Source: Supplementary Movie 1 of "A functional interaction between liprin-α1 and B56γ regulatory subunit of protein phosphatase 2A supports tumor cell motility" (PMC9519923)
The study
The authors use human MDA-MB-231 breast cancer cells to study the scaffold protein liprin-α1 and B56γ, a regulatory subunit of protein phosphatase 2A (PP2A). They deplete each protein with siRNA and measure cell spreading, invasion, migration and lamellipodia.

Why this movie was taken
It is the B56γ siRNA condition of a 2D random migration assay; companion movies show liprin-α1 siRNA and control siRNA. Cells were cotransfected with B56γ siRNA and GFP, then replated on fibronectin-coated wells. Green is GFP and marks transfected cells; it does not report B56γ itself. Cells without green are visible only in the grey transmitted-light image. Single panel, IncuCyte live imaging with a 10x lens, recorded for 5 h; 31 frames, so probably about 10 min apart (interval not stated). No clock or scale bar is visible in the frames checked.

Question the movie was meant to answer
How do cells treated with B56γ siRNA move, in speed, direction and protrusion at their edges, over 5 h?

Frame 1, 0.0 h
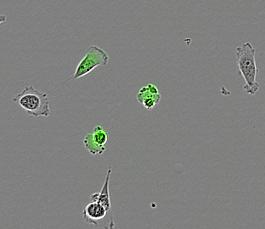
These MDA-MB-231 cells, mesenchymal-like and invasive, crawl singly by coupling two machines: Arp2/3-driven actin growth pushes out a flat lamellipodium at the front, while integrins grip fibronectin and myosin contraction drags the rear free. In other work on this cell line, liprin-α1 supports protrusion by promoting adhesion turnover at the front (PMC5034239). PP2A is a phosphatase whose regulatory subunits, such as B56γ, direct it to particular substrates. The movie asks whether cells treated with B56γ siRNA still extend, hold and steer protrusions. GFP marks likely siRNA recipients but does not show how far B56γ has fallen, and GFP-negative cells are not certain to be untreated.

The cells have attached but differ in polarity. One GFP cell is already organised for migration, with a broad, thin lamella opposite a tapered rear that trails a fine fibre, probably a retraction fibre still stuck to the matrix. The other two GFP cells are compact, with dark knobs around the margin, which could be small ruffles or blebs. One has no dominant front; the third has a thin fan opposite its thick cell body, so it is already weakly polarised. Among GFP-negative cells, one is spread with a ragged margin on most sides, another is elongated with ruffled ends, and a third extends a long, thin process beside a rounded neighbour that may be in mitosis. One frame cannot give speed or direction.

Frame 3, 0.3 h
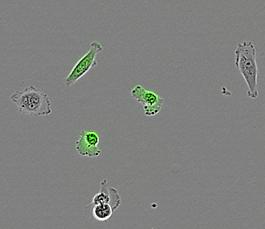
The GFP cells keep building protrusions but differ in whether they hold them. The polarised cell lost its broad lamella within about 10 min and put a small one out at its former tail, then narrowed to a spindle with a ruffled tip back at the original front. Its body ended slightly displaced toward the old rear. Rac-driven actin growth probably competes between the two ends, with neither stabilising for long.

The compact GFP cell spread in all directions, then pulled in its flanks to leave two opposing lobes, which probably pull against each other. The third GFP cell crept a fraction of its length toward the fan opposite its nucleus, so it is the one GFP cell whose early polarity is holding.

GFP-negative cells remodel too: one flattens, the elongated one ruffles in place, and the pair withdraws its long process and opens a curved lamella. Unstable protrusion therefore cannot yet be attributed to B56γ loss.

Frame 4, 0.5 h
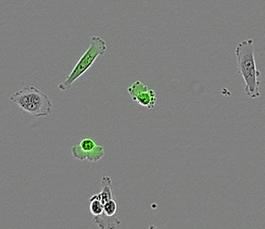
The GFP cells are now resolving, or failing to resolve, the competition between their protrusions. The compact cell has withdrawn one of its two lobes and its nucleus has shifted toward the survivor, as expected if adhesions released on one side and myosin pulled that side in. Dark knobs crowd the retracted margin, probably ruffles or blebs from contraction. The spindle cell instead stretches both ways: its fan widens at the front while its tail lengthens into a small foot, so the nucleus hardly advances. The third cell keeps creeping fan-first with a rounded body behind, but its fan has split into two lobes, perhaps dividing its direction.

In the GFP-negative cluster, two similar rounded bodies now lie side by side where there was one larger round cell, next to the cell with the ruffled process. The round cell has probably divided: each new body is smaller, and a dark band lay across its middle at the start, roughly at right angles to the line along which they separated. No furrow was caught, so rearrangement remains possible. The curved lamella is gone and a fan has opened at the far side of the cluster from the process.

The other GFP-negative cells remodel their edges with little displacement.

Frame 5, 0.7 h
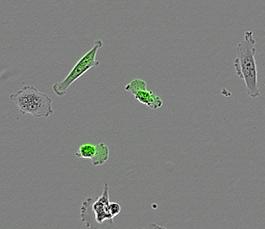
The GFP cells are still choosing between rival protrusions, and only one has clearly chosen. The third cell has lost one lobe of its split fan and kept the other, so its rounded body now trails a single broad lamella with a few small remnants behind. Keeping one lobe has turned its axis by roughly a quarter turn, which suggests that it steers by selective retraction, probably as adhesions release under the losing lobe.

The spindle cell's front fan has collapsed to a small knob with a spur on its flank, while the foot at its tail has widened and the body has shifted slightly that way, so its polarity is swinging back again. The compact cell has re-extended a lobe on the side it had withdrawn, so its apparent resolution was temporary.

In the GFP-negative cluster, one rounded body has become irregular beside the thinning process, compatible with a daughter respreading but not proof of division. A new lamella has opened to one side. The remaining GFP-negative cells ruffle nearly in place.

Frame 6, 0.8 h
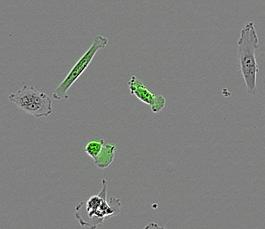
The GFP cells keep reassigning their fronts, with two steering and one stretching between rival ends. The compact cell has reversed: the lobe it had kept has collapsed into dark knobs, while the lobe it had just re-extended on the opposite side has opened into a smooth fan. Its nucleus has barely moved, so protrusion switches faster than the body can follow. The third cell does convert protrusion into travel. Its rounded body has closed up on its lamella by a fraction of its width, and the rear remnants are gone, as expected if rear adhesions released under myosin tension. One side of its lamella has folded into a ruffle while the other extends smoothly, turning the cell again, probably through uneven adhesion along the edge.

The spindle cell has rebuilt its front fan and lengthened, but its ragged tail foot persists, so my "swinging back" was premature.

The elongated GFP-negative cell has advanced its ruffled end, lost its flank ruffles and drawn in its tail, showing clearer polarity. In the cluster, the rounded side cell is no longer distinct, and thin lamellae flank the crowded bodies, compatible with respreading.

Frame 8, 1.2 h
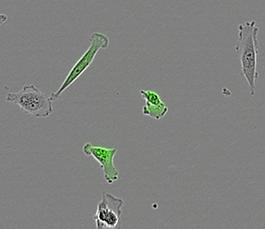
The GFP cells now convert some protrusion into travel, but only one releases its rear fully. The compact cell kept its new fan for about 30 min, long enough for the nucleus to follow: its old rear lobe briefly smoothed into a foot, then withdrew, and the shortened body moved fan-first by about a third of its length within about 10 min. Dark folds now fringe the fan, probably ruffles where protruding membrane has not adhered.

The third cell's lamella split again, its lower lobe lengthening while the upper became a taut corner. The rounded body flattened and the nucleus moved into the former lamella, but a small ruffling foot has formed behind, so traction is probably divided.

The spindle cell's front fan shrank to a thin-necked remnant and rebuilt wider as its tail foot narrowed to a point touching a GFP-negative neighbour. Its nucleus barely advanced, suggesting a still-anchored tail.

In the GFP-negative cluster, two rounded bodies stay together as the narrow process gives way to a broad sheet. The elongated GFP-negative cell widens its front and moves its nucleus forward by about a tenth of its length, so for now it is one of the better polarised cells.

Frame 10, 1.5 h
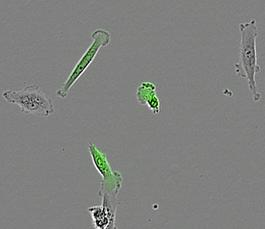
The GFP cells now show two outcomes of the same end-to-end competition: one reverses and another commits. The compact cell put out a knobbed, ruffling lobe at its old rear while its fan narrowed. It then lost that fan and broadened the new lobe, leaving the nucleus at what is now the back. The nucleus itself barely moved, so the fan it followed earlier bought no lasting direction. Rac activity probably switched ends as old adhesions gave way.

The third cell lost its taut corner and straightened. Its rear foot briefly widened into a rival fan, then collapsed to a tapered tip with fine fibres while the front spread and the nucleus advanced. That front now meets or overlaps the GFP-negative cluster's sheet, with no recoil yet.

The spindle cell's tail has come free of its neighbour and shortened, so the anchorage I suggested was temporary; its front again collapsed and rebuilt, with slight advance.

The elongated GFP-negative cell shifts its nucleus forward but lengthens its tail into a small foot, so it too pulls both ways.

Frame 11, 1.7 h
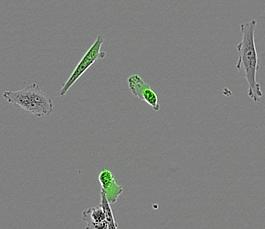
The third cell has now let go of its rear, a step the compact cell managed once before reversing and the spindle cell has not shown cleanly. Its tapered tail and trailing fibres are gone, the body has rounded up against the lamella, and the rear has jumped forward by most of a cell-body length while the front gained about half as much. This fits stretched rear adhesions failing under myosin tension, with stored strain recoiling. The brighter GFP in the body mostly reflects its new thickness.

The GFP-negative cluster's sheet, which had met this front, has narrowed to a taut, dark process still alongside it. Contact may have triggered that collapse, but sheets here also retract without contact.

The compact cell is backing its reversal: the ruffling lobe extends further, the nucleus follows slightly, and the knobbed rear smooths into a short tail. The spindle cell has lost its front fan and its tail foot together within about 10 min, leaving pointed ends and a small flank knob, with little nuclear travel. Simple competition would predict one end gaining as the other lost, so something shared by the whole cell, perhaps a pulse of contraction, may act on both.

The elongated GFP-negative cell's tail foot has spread into two ruffling prongs, so it is pulled both ways.

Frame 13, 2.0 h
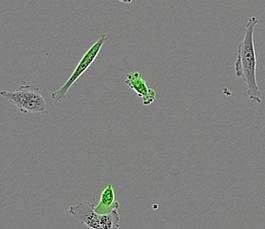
The third cell is turning its rear release into sustained travel. Its rounded body followed the lamella by more than its own width, the lamella re-formed as a nearly symmetric fan, and the body then stretched into a teardrop with a short new tail, so traction is again loading the rear. Its front now abuts or overlaps the GFP-negative cluster without an obvious recoil. There, the taut process shortened into a rounded body, which then flattened as thin sheets opened on both sides. That respreading against a neighbour weakens my idea that contact alone triggered the earlier collapse.

The compact cell's reversal did carry its nucleus forward, but mainly by drawing in the rear: the lobe gained almost no ground and became knobbed, and a new ruffling lobe then opened at the old rear. Adhesion there is probably too brief to hold a front.

The spindle cell opened rounded lamellae at both ends almost simultaneously. Only the tail foot persists, with little nuclear travel. The elongated GFP-negative cell switches flank ruffles and merges its tail prongs, also nearly in place.

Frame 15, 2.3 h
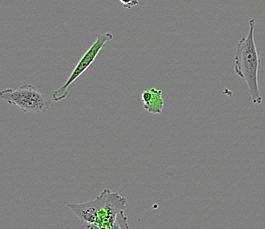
The compact cell again releases its rear, for the second time, so it can complete a migration step but has not yet kept its direction after one. Its newest lobe widened into a lamella while the opposite end shrank to a small ruffling foot. That foot then let go within about 10 min, leaving a short cell with its nucleus at the back of a broad lamella. This is another reversal, but the body followed by about a third of its length, suggesting that the new front's adhesions outlasted the rear's under myosin tension.

The third cell stretched over a ruffling rear foot, then lost its tail for a second time and rounded up among the GFP-negative cluster, crawling over or under it rather than recoiling. A GFP-negative cell spread a broad sheet into the vacated space.

The spindle cell alternated ends: its front fan opened as the tail foot narrowed, then shrank as the foot reopened. The ends may compete for limited Rac activity or membrane; the nucleus hardly moved.

The elongated GFP-negative cell switched flank ruffles before broadening one side, again nearly in place.

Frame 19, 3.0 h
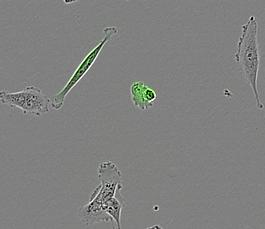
The compact cell is turning on the spot because its protrusion keeps moving around its edge. Its lamella first advanced with heavy ruffling, then within about 10 min was replaced by one at the opposite end. That new front swept around the flank, while the nucleus came to lie behind it. The net gain is less than a cell length, so the rear release in my last note bought another turn, not directed travel. Probably no adhesion zone lasts long enough to fix the front.

The third cell shows the contrast: it crossed the GFP-negative cluster and left the field within about 30–40 min. As it left, one cluster cell drove out a ruffled lobe by more than a body width; its neighbour withdrew a pointed process.

The spindle cell held lamellae at both ends for much of this interval: a small fan and foot enlarged together, the front fan then collapsed and reopened on a thin neck, and the foot stayed spread throughout. The ends do not have to trade places. Its body ends slightly back toward the tail foot, which now lies close beside its neighbour.

The elongated GFP-negative cell gathers ruffles near one end and tapers the other, with its nucleus nearly still.

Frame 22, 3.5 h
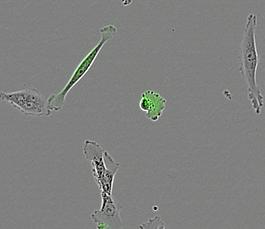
The compact cell has swapped its front for its rear again, this time through a bipolar stage: it stretched with a ruffling lobe at each end, drew in the old front, then spread a broad, knob-edged lamella on the opposite side. Its body followed the new front by about a third to half a cell length, which mostly returns ground gained earlier, so the cell shuttles back and forth.

The spindle cell went from front fan only to tail foot only within about 10 min, then opened both. Their alternation fits competition for a limited resource such as Rac activity, but their coexistence argues against strict exclusion. Balanced traction probably keeps the nucleus almost still.

GFP-negative cluster cells show steadier travel: the ruffled lobe kept advancing and smoothed, and its body followed as a second lamella opened alongside. Another cell spreads the opposite way, stretching a narrow neck between them. GFP at the field edge beneath it could be the third cell returning, or another cell.

The elongated GFP-negative cell traded flank ruffles for ruffling tail prongs, again with little nuclear travel.

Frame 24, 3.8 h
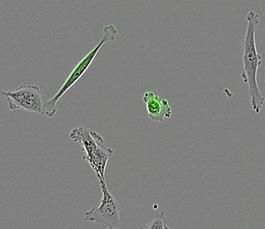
The spindle cell again lets both ends go together: both fans collapsed within about 10 min, leaving thin tips, and then both reopened, as they did near 1.7 h. A shared cell-wide cycle, perhaps a contractility pulse or a dip in Rac activity, fits these episodes better than the ends simply trading a limited resource, although at other times they do alternate. The tail foot reopened slightly beyond its earlier position against the GFP-negative neighbour, and the body crept that way, so slow net reversal persists.

The compact cell's nucleus moved into its former lamella as that front shrank to knobbed ruffles, while a thin, smoother margin opened around the flank. The body followed a little before the front turned again.

The upper GFP-negative cluster cells keep advancing although their smooth front became ruffled and the second lamella withdrew and re-formed. The lower cell's nucleus stays nearly still, so the neck between them lengthens and thins under opposed traction. The GFP at the field edge has gone, leaving its identity unresolved.

The elongated GFP-negative cell narrows its tail prongs without travelling.

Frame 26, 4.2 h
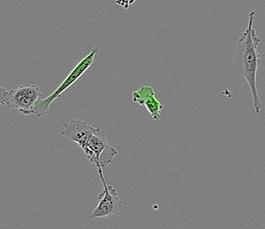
The spindle cell has lost its original front more deeply than at any earlier collapse. Both fans were still open about 10 min earlier. Then the front fan vanished and that end recoiled by roughly a quarter of the cell's length, while the tail foot held and now overlaps its GFP-negative neighbour. The nucleus moved only slightly, so this was mainly shortening, probably as front adhesions failed under myosin tension. The foot's survival shows the ends are not always in step.

The neighbour responded as the foot pressed onto it: its edge on that side pulled back, its body rounded, and thin ruffles opened on its far side. This resembles contact inhibition of locomotion, although being pushed could do the same.

The compact cell stretched between two knobbed lobes, then widened one into a fan and shrank the other, reorienting again around a nearly still nucleus.

In the GFP-negative cluster, two cells with a visible border advance behind a broader, smoother sheet. The neck thins further, and the lower cell has drawn in its far lamella, opened ruffles beside the neck and crept toward it, so the opposed traction is easing. The elongated GFP-negative cell swaps a flank lamella for ruffles near one end, still in place.

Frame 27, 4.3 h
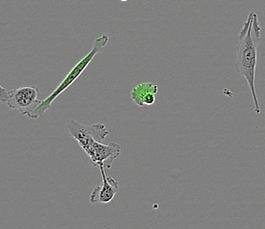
The compact cell has finished another rear release. The lobe that was shrinking has let go, and the thick body has rounded up and moved into the base of a broad lamella fringed with small ruffles. The rear travelled much further than the front, as expected if myosin tension pulled in weakly held adhesions. Earlier releases in this cell led to turns, so this step need not fix its direction.

The spindle cell has pushed a small, curled fan from the end that had recoiled, while its foot narrows against the neighbour and the nucleus hardly moves. The front lost its grip for only about 10 min. The neighbour has rounded further, with its body drawn clear of the foot and thin sheets on either side.

In the GFP-negative cluster, the lower cell has withdrawn its far margin, rounded up and moved along its shortened neck, so contraction is now closing the gap. The upper cells redirect protrusion, narrowing one side of their sheet and opening ruffled lobes along the opposite flank. The elongated GFP-negative cell lengthens its flank folds in place.

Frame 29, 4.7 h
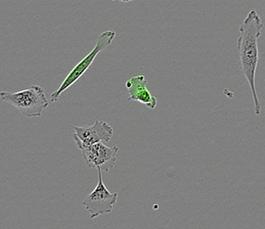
The spindle cell has reversed its hold by giving up the foot that had pressed on its neighbour since about 3.8 h. The foot first narrowed to a thin taper, then came off the neighbour. Meanwhile the front fan went from a knobbed tip to a longer, smoother lamella, and the nucleus edged back toward it, recovering only part of its slow drift the other way. The better-held end has probably switched for now, with myosin tension pulling in the weaker one. The neighbour, rounded while the foot was on it, flattens and spreads a lamella toward the freed space.

The compact cell held its rounded rear for about 10 min, then flattened and put a small lobe out behind its nucleus as the front narrowed to knobbed corners. Its rear release again failed to fix direction.

The lower GFP-negative cluster cell shifted briefly up its neck, then spread a broad lamella the opposite way and restretched the neck, so the gap closure I described was temporary. The upper pair flattens, its border clearer. The elongated GFP-negative cell merges its flank folds into one broad lamella with little travel.

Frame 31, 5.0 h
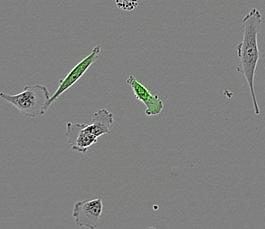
The lower GFP-negative cluster cell has broken away, ending the tug-of-war along its neck. Within about 10 min the neck parted, leaving a short spike that was then absorbed as the cell moved off behind its lamella. The upper pair lost its facing sheets and bunched up the other way. Recoil on both sides suggests the neck was under tension, either a stretched adhesive tail or possibly a bridge left from division.

The compact cell reversed again: its old front contracted to a ruffled taper while the small lobe behind the nucleus became a broad fan. The spindle cell's front collapsed and recoiled as its tail lengthened onto its neighbour's advancing lamella, so the switch of ends I described lasted only minutes.

After 5 h, these two GFP cells protrude vigorously but rarely keep a front, whereas the third travelled. The elongated GFP-negative cell also stays put, so this movie alone cannot assign the instability to B56γ loss.

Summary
MDA-MB-231 cells crawl by pushing out actin-driven lamellipodia, gripping fibronectin through integrins and pulling the rear in with myosin. Travel requires one front to outlast its rivals and the rear to let go. Here protrusion was constant, but those later steps often failed.

The GFP spindle cell kept opening and losing fans at both ends (0.3–5.0 h). Its nucleus ended less than half a cell length toward its original tail. The compact GFP cell repeatedly swapped front and rear, with clear rear releases near 1.2, 2.3 and 4.3 h, each followed by a turn or reversal, and finished close to its start. The third GFP cell kept one lobe of a split fan (0.7 h), released its rear (1.7 and 2.3 h), crossed a GFP-negative cluster and left the field by 3.0 h.

GFP-negative cells also varied: the elongated one ruffled almost in place, while a pair from the cluster advanced about two cell lengths, mostly after 2.3 h. The neck joining it to a third cell parted between 4.7 and 4.8 h. Forces and molecular activities were inferred, not seen.

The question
Partly answered. The GFP cells, the likely B56γ siRNA recipients, protruded vigorously, changing fronts within about 10–30 min. Two of three had little net displacement over 5 h (net distance about 12% and 2% of path length) and kept reversing or turning (for example 0.8, 1.5, 3.5 and 5.0 h). The third moved about two of its own lengths by 2.0 h, after an early turn, then left view; its net distance was about three quarters of its path.

The control siRNA companion movie shows a similar spread: two GFP cells wandered or turned (16% and 10%), one while attached to a neighbour, and one travelled (73%). Poor persistence is therefore not special to this movie. The control cells do look broader, with smoother lamellar edges than the knobbed ones here, but brighter GFP and a different field make that only a lead. Absolute speed cannot be given without a scale and confirmed interval. With three cells per condition, GFP that does not measure knockdown, and GFP-negative cells behaving similarly, neither the instability nor the edge texture can be assigned to B56γ loss.

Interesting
1. The spindle cell's two fans sometimes alternated (3.2–3.3 h) and often coexisted, but twice, near 1.7 and 3.7 h, both collapsed together and both reopened within about 10 min. Alternation suggests competition between ends, while synchrony suggests a cell-wide pulse of contractility or Rac activity. The events are clear but come from one cell, so the mechanism is a guess. Rac and RhoA biosensors imaged every few seconds, with mild myosin inhibition, would separate these.

2. Contact had different outcomes. The third cell crossed the GFP-negative cluster without obvious recoil (2.0–3.0 h), whereas the spindle cell's neighbour withdrew and rounded while the foot pressed on it (4.0–4.5 h), then respread when it left. This could mean variable contact inhibition of locomotion, or passage over or under neighbours. I am fairly sure of both events but not of the layer or any link to B56γ. Confocal imaging with membrane markers, scoring collisions in control and rescued cells, would test it.

3. The cluster neck recoiled on both sides when it parted (4.8 h), suggesting tension. It could be an adhesive tail or a late division bridge, since one round cell probably divided around 0.5 h, though which later cells are its daughters is unknown. I am moderately confident about tension. Laser cutting, with tubulin and midbody markers from before division, would distinguish these.

